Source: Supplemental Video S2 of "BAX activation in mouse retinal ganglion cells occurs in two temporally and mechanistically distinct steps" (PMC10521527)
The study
The authors crush the optic nerve of adult mice, which leads to death of retinal ganglion cells (RGCs), and follow the pro-apoptotic protein BAX in these cells by static and live imaging, to learn how its activation proceeds and what controls it.

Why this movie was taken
It is part of the live imaging of RGCs in retinal explants. BALB/cByJ mice received AAV2 carrying GFP-BAX in the eye, had nerve crush about one month later, and the retina was explanted 7 days after crush. Green is GFP-BAX: an even signal means diffuse, cytosolic protein; puncta mean protein gathered at mitochondria. Magenta (colour assignment inferred) is DRAQ5, a nuclear dye also used to check for tissue drift. One panel, spinning-disc confocal. Per the methods, z-stacks were taken every 5 min for up to 3 h; 27 frames would be about 130 min if each is one time point (not confirmed). No clock or scale bar is visible in the frames supplied.

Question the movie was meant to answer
How is GFP-BAX distributed in an RGC after nerve crush, and does this change during the imaging session?

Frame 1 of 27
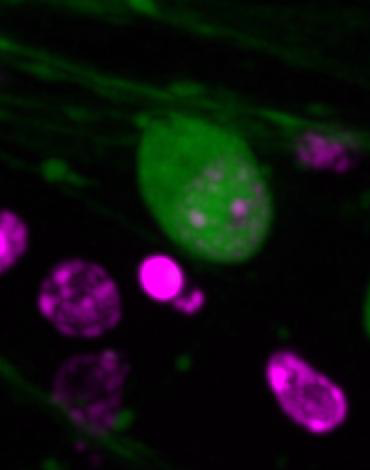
The system is a retinal ganglion cell (RGC) in explanted retina, a week after its axon was crushed in the optic nerve. In healthy neurons BAX is mostly an inactive cytosolic protein, cycling on and off mitochondria. Earlier work shows that axon injury drives DLK/JNK stress signalling and induces BH3-only proteins. These let BAX insert into the mitochondrial outer membrane, oligomerise and permeabilise it, and RGCs lacking BAX survive crush. The imaging asks whether this cell's GFP-BAX stays dispersed or gathers into mitochondrial puncta.

For now the RGC holds its BAX in the diffuse state: GFP-BAX fills the large soma almost evenly, with no distinct puncta. It also overlaps the off-centre nucleus, either as nucleoplasmic protein or as cytosol above and below it. That nucleus is still large, with dispersed chromatin and a few discrete DRAQ5-rich foci, so the cell shows no apoptotic condensation. Thin GFP-BAX-containing processes beside it, probably axons of transduced RGCs, carry occasional swellings.

Death has nonetheless reached this neighbourhood: just below the soma, a nucleus has collapsed into a uniform, intensely stained sphere with a small fragment, typical of apoptotic pyknosis, though its cell type is unknown. The other nuclei keep textured chromatin and lack obvious GFP-BAX; they probably belong to untransduced RGCs, amacrine cells, glia or vascular cells.

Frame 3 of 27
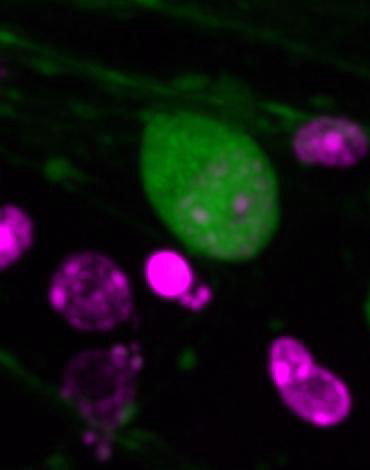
The RGC still holds most of its GFP-BAX in the diffuse, cytosolic state, but the distribution is now slightly less even: the cytoplasm beside the nucleus has a faint, fine mottling in the latest frame. This could be the first BAX gathering on mitochondria, or simply cytosol showing around organelles that exclude it. One frame cannot separate these, and no discrete bright puncta have formed. The soma keeps its size and smooth outline, and its nucleus keeps dispersed chromatin with the same DRAQ5-rich foci, so nothing suggests that execution of apoptosis has begun.

The neighbouring nuclei probably did not change state. One near the axons looks fuller, another shows a cleft, and small DRAQ5-stained globules come into view around the faint nucleus, all together, which fits a small shift in the sampled depth. That shift could also contribute to the mottling. The globules may be debris from a dead cell. The pyknotic nucleus stays compact and has not been cleared.

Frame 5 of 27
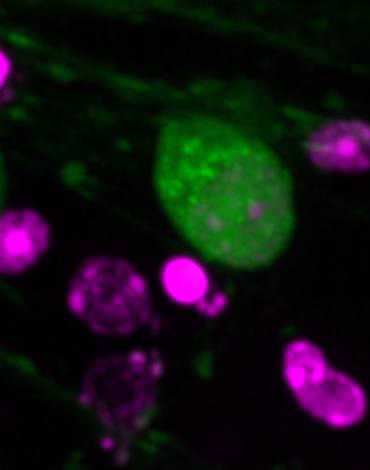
The RGC has begun moving BAX out of the diffuse pool and onto what are most likely its mitochondria. Discrete GFP-BAX puncta appear in the cytoplasm beside the nucleus one frame after the faint mottling, then become brighter and more widespread there by the next. This makes the earlier mottling more likely to have been the start of recruitment. A depth shift is now a poor explanation, because the cell's own nucleus and its neighbours keep nearly the same profiles while the tissue drifts sideways.

If frames are 5 min apart, this took about 10 min. Many sites lighting up almost together suggests a cell-wide trigger, probably followed by self-amplification: in other systems, membrane-inserted BAX recruits and activates more BAX. Considerable diffuse GFP-BAX remains, including over the nucleus, so recruitment is incomplete. Soma shape and DRAQ5 foci are unchanged, so BAX gathering precedes any visible nuclear collapse; membrane permeabilisation itself is not reported here.

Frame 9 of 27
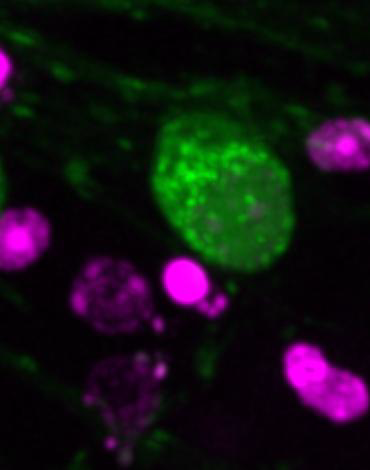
The RGC is now draining its diffuse BAX pool into the puncta. GFP-BAX puncta brighten steadily and crowd together beside the nucleus and along its axon-facing margin, while the even signal over the nucleus falls by about 15% and the outer axon-facing cap also dims. Neighbouring axons do not dim, so bleaching alone is a poor explanation; transfer from soluble to membrane-bound BAX fits better.

Recruitment also reaches the periphery: puncta in the thin cytoplasm along the far rim of the nucleus gain contrast steadily from the first frame of this interval, only about one frame behind the dense group. Such a short lag fits a nearly cell-wide trigger; the rim may look later mainly because its thin cytoplasm holds less BAX.

A focal drift accompanies this, since the RGC's DRAQ5 signal falls by about 40% and neighbouring nuclei change gradually. It could explain the few puncta over the nucleus and part of the fading there.

The soma has not shrunk and its nucleus has not condensed, so over roughly 20 min (if 5 min per frame) BAX accumulation advances without visible cellular collapse.

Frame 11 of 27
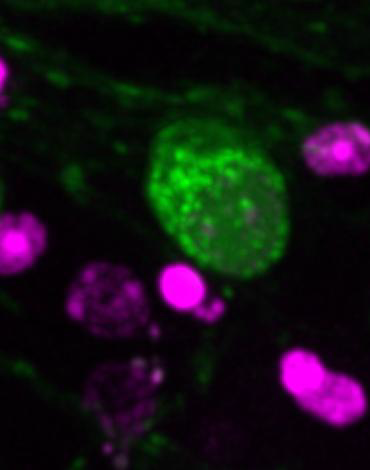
The RGC keeps shifting BAX from the soluble pool to its puncta, but this interval adds to an established pattern rather than starting a new phase. The dense GFP-BAX cluster beside the nucleus keeps its arrangement and gains little brightness, while puncta along the far nuclear rim become somewhat clearer and the diffuse signal between them fades a little further. Stable positions are what membrane-anchored BAX on slow-moving mitochondria would give. The slower gain could mean that the sites or the available soluble BAX are becoming limiting, though two frames cannot establish that.

The outermost axon-facing part of the soma stays dim with only faint mottling, so the puncta lie mainly between this cap and the nucleus. The cap probably holds few mitochondria in the sampled depth.

The RGC's nucleus and soma remain uncondensed. One lobe of the two-lobed neighbouring nucleus has become uniformly intense, but its DRAQ5 signal now reaches the display limit, which hides any remaining texture. Nearby DRAQ5-stained globules fade simultaneously, so focal drift is as likely as chromatin condensation.

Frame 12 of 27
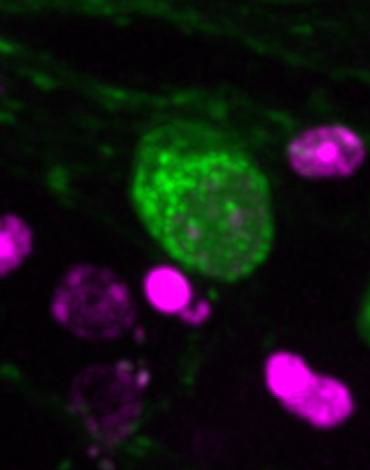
The RGC's BAX distribution has reached a near-steady state over this single interval. The GFP-BAX puncta beside the nucleus and along its far rim keep their arrangement and roughly their brightness, and diffuse signal persists over the nucleus and in the dim axon-facing cap. This fits BAX stably anchored on mitochondria that barely move, with little net transfer from the remaining soluble pool. One interval cannot show whether recruitment has stopped or merely slowed.

The soma outline and DRAQ5 foci keep their arrangement, so the cell still tolerates this BAX load without visible collapse. The pyknotic neighbour and its fragment persist uncleared. The two-lobed nucleus keeps its size, and its larger lobe still has texture; its smaller lobe is too intense on this display for further condensation to show.

Tissue drift brings back into view another GFP-BAX-positive body, probably a second transduced RGC, whose edge was also present in the first frames; too little is visible to judge its BAX state.

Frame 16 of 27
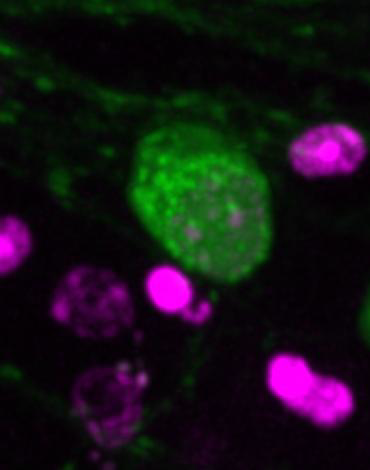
The RGC's BAX now appears to be going back toward the diffuse pool. The GFP-BAX puncta keep their pattern and nearly all their contrast through the first two intervals, then fade beside the nucleus and along its far rim; about 40% of the excess texture is gone by the end. Over the same frames, diffuse signal rises in the axon-facing cap and over the nucleus, each by roughly 15%. Loss from puncta with a gain in diffuse signal argues against bleaching alone and fits release of BAX from mitochondria. In other cells BAX accumulated on mitochondria can return to the cytosol before commitment to death. BCL-XL promotes this return in HCT116 cells but holds BAX on mitochondria in mammary epithelial cells (PMC3594749), so its role here is open.

Reversal would mean that much of this BAX was loosely associated rather than locked into oligomers, so my earlier reading of stable anchoring now looks too strong. A focal shift remains a real alternative, since the RGC's DRAQ5 foci and the faint neighbouring nucleus become clearer, although other nuclei stay sharp. Many puncta persist, and neither soma nor nucleus collapses.

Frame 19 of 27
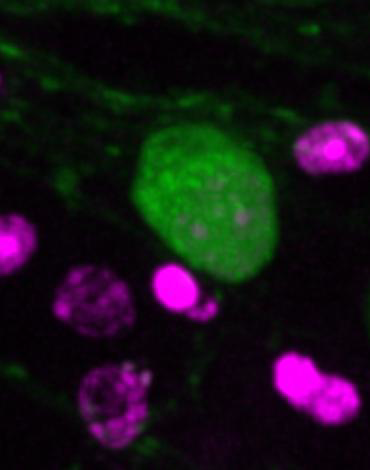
The RGC has returned most of its visible BAX to the diffuse pool. GFP-BAX puncta still stand out one frame on, weaken clearly in the next and survive only as faint mottling beside the nucleus by the end, while those along the far nuclear rim merge into an even signal. Meanwhile, diffuse GFP-BAX rises over the nucleus and in the axon-facing cap, so redistribution explains this better than bleaching or degradation.

A focal shift is now a weaker explanation, though some drift continues in the faint neighbouring nucleus: the RGC keeps the same DRAQ5 foci and outline, and most other nuclei hold their profiles. Loss across the whole soma suggests a cell-wide change, probably faster removal of BAX from mitochondria or a weaker recruiting signal; these frames cannot distinguish them. Most of this BAX was therefore probably not locked into stable oligomers. The soma remains full and retains its GFP-BAX, arguing against plasma-membrane rupture, but whether mitochondria were permeabilised is unknown.

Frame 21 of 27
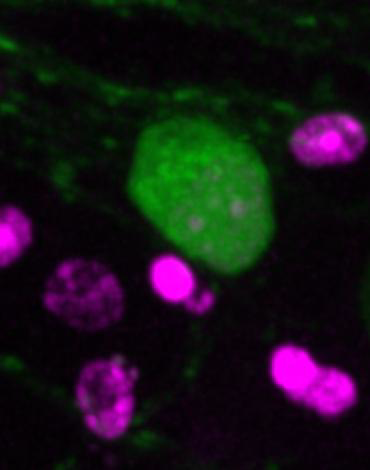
The RGC is close to completing its return to diffuse BAX, and the change is slowing. The faint GFP-BAX mottling beside the nucleus softens a little further, while signal over the nucleus and in the axon-facing cap stays nearly even. A slowing decline is what would be expected if few mitochondria still hold excess BAX and exchange is settling toward a mainly cytosolic balance. The remaining texture could be a small bound fraction, or cytosol around organelles that exclude it. The soma stays full and the DRAQ5 foci stay dispersed, so the cell still shows no visible collapse after this episode of BAX gathering.

Below the pyknotic cell, a textured nucleus shrinks in profile by about 15% over the two intervals while its DRAQ5 signal brightens by about a quarter, mostly along one side. It keeps texture and a pale interior, so it is not pyknotic. A different optical section, a change in shape or early chromatin condensation could each explain this. Globules at its edge carry signal in both channels; they may be autofluorescent lysosomes or engulfed debris, perhaps in a phagocyte, but that is a guess.

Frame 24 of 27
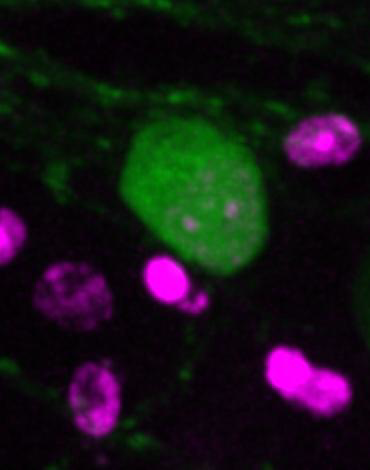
The RGC has now nearly completed its return to diffuse BAX. The remaining GFP-BAX mottling beside the nucleus loses contrast and leaves an almost even cytoplasm, much like the first frame. No puncta re-form, so whatever drove the gathering has not produced a second visible wave.

The former puncta region dims by about 8% while the rest of the soma gains no obvious signal. This last step could therefore combine release of a small bound fraction with minor bleaching or a slightly different depth, and the DRAQ5 foci do look a little clearer. The soma stays full and its chromatin dispersed, so the cell shows no visible commitment to death. That does not prove its mitochondria escaped permeabilisation, or that it will survive.

The textured nucleus below the pyknotic cell shrinks by another 15% or so in profile, but it no longer brightens overall and its edge globules fade. Its total DRAQ5 signal therefore falls, which favours a shifting optical section over ongoing condensation. The pyknotic cell and its fragment remain uncleared.

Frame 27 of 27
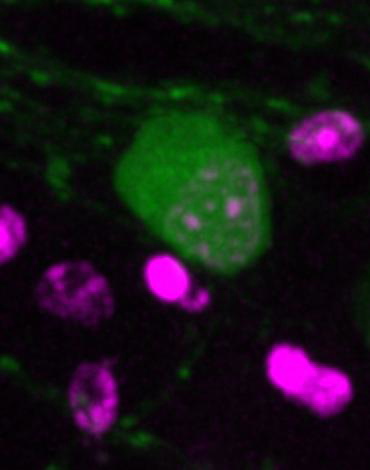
The RGC ends the session with its BAX diffuse again: GFP-BAX is smooth throughout the cytoplasm beside the nucleus, the last mottling has almost gone, and no puncta re-form. From first puncta to near-complete loss, the episode lasted roughly 80 min (if 5 min per frame). Visible BAX gathering was therefore reversible here, although a small bound fraction could be hidden in the diffuse signal.

The nucleus stands out because its DRAQ5 foci are clearer, not because it lacks BAX: GFP-BAX over it is within about 10% of the cytoplasm beside it. Some BAX may therefore be nucleoplasmic, although cytosol above or below could still contribute. The whole soma dims by about 15% in these frames while its profile widens and the neighbouring axons do not fade. Nearby nuclei change texture slightly too, so a different optical section explains this better than bleaching or BAX loss.

The full soma and dispersed chromatin show no apoptotic collapse, but the cell's eventual fate is unknown. The pyknotic neighbour remains uncleared.

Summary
In healthy neurons, BAX is mostly soluble. Other work shows that nerve crush activates stress kinases and BH3-only proteins, which drive BAX onto mitochondria, where oligomers can permeabilise the outer membrane. This RGC, a week after crush, starts with diffuse GFP-BAX (times assume 5 min per frame). Faint mottling at frame 3 (10 min) becomes discrete puncta by frames 4-5 (15-20 min). They brighten, and the far nuclear rim follows about one frame behind (frames 6-9, 25-40 min), as the diffuse signal fades. The pattern is near steady at frames 9-13 (40-60 min), with contrast highest near frame 11. The puncta then weaken: about 40% of their excess texture is lost by frame 16 (75 min) and about three quarters by frame 19 (90 min). GFP-BAX is nearly smooth at frame 24 (115 min) and stays so to frame 27 (130 min). The cell therefore appears to gather BAX and then release it, probably because the balance between recruitment and removal shifted. Its soma becomes more angular but does not shrink, and its chromatin does not condense. A neighbouring pyknotic nucleus persists throughout. A second GFP-BAX-bearing cell at the edge of view dims by about half around frames 17-20 as its profile broadens; loss of focus and leakage cannot be separated.

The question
GFP-BAX does change distribution during the session: it is diffuse (frame 1), gathers into puncta (frames 4-13), then disperses (frames 14-27). For this one RGC the movie shows the change in distribution clearly; it answers the mechanism only partly. Depth drift is real: the RGC's DRAQ5 signal halves by frame 9 and recovers later, and the section differs again by frame 27. It does not explain the cycle well, because puncta first appeared while nearby nuclei kept their profiles. In addition, frames 14 and 20 have equal RGC DRAQ5 signal yet puncta texture is halved. During dispersal diffuse signal rose, so bleaching or degradation alone also fits poorly. A small bound fraction could remain hidden. No mitochondrial marker or permeabilisation reporter is shown, so mitochondrial location is inferred. In the companion movie S1, two RGCs become punctate and stay so to the end, so reversal is not universal, and how common it is remains unknown.

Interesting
1. The RGC lost a soma-wide set of puncta without visible collapse. Its BAX may have stayed short of stable oligomers, or only some mitochondria were permeabilised. Reversible mitochondrial BAX accumulation before commitment is known in epithelial cells (PMC3594749). Confidence in reversal is fairly high, in mechanism low. Test: image a cytochrome c or SMAC reporter with TMRM, inhibit BCL-XL, and follow the cell for longer.

2. The axon-facing cap stayed dim and showed only faint mottling at frames 9-12, with about half the contrast of the nuclear rim. It may hold few mitochondria, or mitochondria that resist recruitment. Confidence in the pattern is moderate, limited by optical section. Test: mitochondrial matrix label with full z-stacks, comparing BAX per mitochondrion.

3. GFP-BAX-bearing axons look more continuous at frame 1 and become gradually patchier, by about a quarter to a third in relative contrast, without losing mean signal; they remain patchy after the soma becomes diffuse. This could be axonal beading or BAX gathering on axonal mitochondria, under control separate from the soma. Confidence is low, because depth drift could produce it. Test: co-express an inert cytosolic marker and a mitochondrial marker, and compare crushed with uncrushed retinas.

